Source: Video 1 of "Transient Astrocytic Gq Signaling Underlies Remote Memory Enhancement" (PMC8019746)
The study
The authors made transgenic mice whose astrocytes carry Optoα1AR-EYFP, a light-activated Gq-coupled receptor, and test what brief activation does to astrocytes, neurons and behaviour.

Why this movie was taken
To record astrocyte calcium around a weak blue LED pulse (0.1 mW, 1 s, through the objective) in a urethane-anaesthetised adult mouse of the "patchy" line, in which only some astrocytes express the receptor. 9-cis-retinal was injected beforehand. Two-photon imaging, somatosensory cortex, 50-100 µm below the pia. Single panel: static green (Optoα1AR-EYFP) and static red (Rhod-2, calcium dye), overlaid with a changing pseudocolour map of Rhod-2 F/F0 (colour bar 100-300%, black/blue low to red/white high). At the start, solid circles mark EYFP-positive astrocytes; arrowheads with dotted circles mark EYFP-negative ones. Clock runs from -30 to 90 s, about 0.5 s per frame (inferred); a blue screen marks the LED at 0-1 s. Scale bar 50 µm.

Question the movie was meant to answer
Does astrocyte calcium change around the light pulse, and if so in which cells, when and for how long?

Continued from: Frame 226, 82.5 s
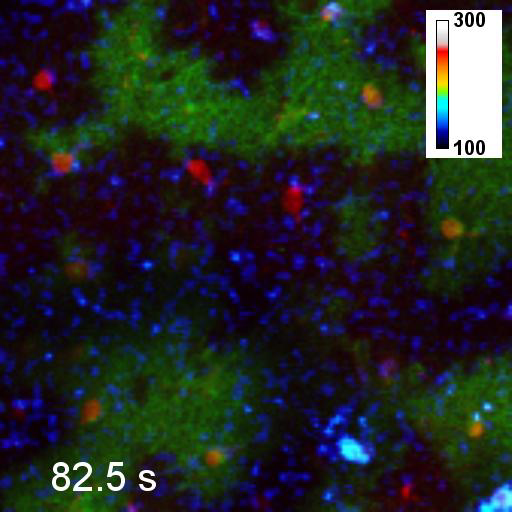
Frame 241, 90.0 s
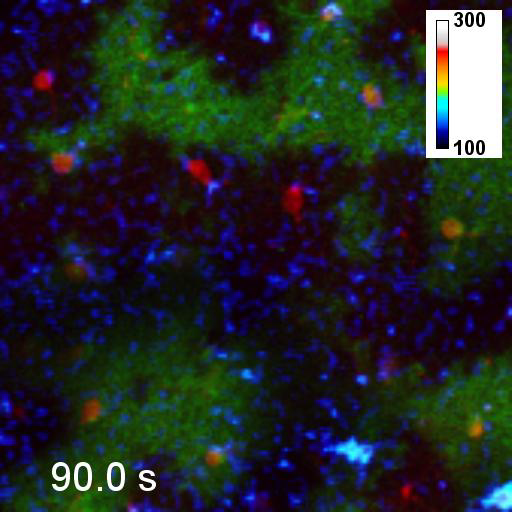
The astrocytes end the recording close to rest, with calcium clearly raised at only two sites. The lower soma between the two lower EYFP territories loses its compact peak after 84 s and becomes a weaker, patchier signal by 87.5-89 s; its nearby processes flicker without building another burst. The bottom-right cell dips to its lowest level near 85 s, then recovers slightly by 89-90 s. Clearance now probably outweighs residual IP3-driven release in the first, while weak release still about balances extrusion in the second. The top soma also stays faintly raised, by about 25-30%, slightly more than a few seconds earlier, so minor late release is not confined to the two cells. The spots beside the lower-right soma fade by 87.5 s.

The marked receptor-free somata stay near baseline, with only faint specks in a process beside one.

Overall, a 1 s weak pulse was followed within 2.5 s by staggered, cell-scale calcium release that cleared from most cells by about 43-57 s. The flat marked cells argue against a general light effect. The longest responders have faint or moderate rather than absent EYFP, so low receptor levels could account for them, though recruitment by neighbours remains possible.

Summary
Optoα1AR puts astrocytic Gq signalling under light control. IP3 then probably releases calcium from the endoplasmic reticulum, and pumps clear it. Before light, astrocytes showed only small, brief fluctuations, the largest about 13 µm across. After the 0-1 s pulse, calcium rose at separate sites from 2.5 s; the tissue is hidden until 1.5 s and the 2.0 s frame reads low everywhere, so an earlier start is possible. Several cells ignited in their processes before their somata, and by 7.5 s the first cells were filling their arbors without a front crossing the tissue. Recruitment was staggered: the right-edge receptor-bearing soma rose by 6 s, the lower-left one by 9 s and the upper-right one by 9-10.5 s, while the lower-left EYFP core joined only at about 18-25 s. Clearance began in early cells by 15 s. Most arbors faded before their somata, with brief local re-releases, and most cells were near baseline by about 43-57 s. Three cells lingered with slow fluctuations; one ended near 75 s and two remained weakly raised at 90 s.

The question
Largely answered for this field. Calcium clearly rose after the pulse, by 2.5 s after light onset, with cells joining until about 25 s and mostly recovering by 43-57 s (two sites outlasted 90 s). All three marked EYFP-positive somata responded, peaking at roughly 230-285% F/F0, while all three marked EYFP-negative somata stayed flat. The response followed the EYFP map: 88% of the brightest EYFP area responded, against 15-18% of the area with almost none, and bright somata without EYFP stayed near baseline. That supports receptor-dependent activation. The flat cells are not simply unable to report calcium as a group: with tenfold stronger light in another recording from this study, marked EYFP-negative somata do rise, later than the positive ones. Limits remain: a few responding process areas show almost no EYFP in this plane, one small EYFP patch never responded, and this is one trial without a receptor-free animal or a no-light control.

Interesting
1. Some of the strongest and longest responders, between the two lower territories, lie in faint EYFP, dim but several times that around the marked receptor-free cells. Low receptor levels may be enough, so threshold or clearance could matter more than receptor amount; ATP or gap-junction input, or F/F0 inflated by dim resting dye, could add to it. The response is certain, its cause is not. Test with anti-GFP staining of the same cells, P2Y or connexin block, and a ratiometric indicator.

2. Processes often led somata and usually cleared first, but one soma led its process and one process outlasted its soma. In awake mice, locomotion-driven signals also start in distal processes and then reach the soma, but there the soma fades first (PMC10278990). Surface-to-volume ratio, receptor density or IP3-receptor distribution could set this order. I am moderately confident, given 0.5 s sampling in one plane. Test with fast volumetric imaging of membrane-targeted GCaMP and in IP3R2 knockouts.

3. Lingering cells rebounded out of step until late (60-75 s), suggesting cell-autonomous IP3-receptor cycling on residual IP3. Spontaneous activity is possible, so confidence is low to moderate. Test with an IP3 sensor, repeated trials, sham pulses and phospholipase C block.

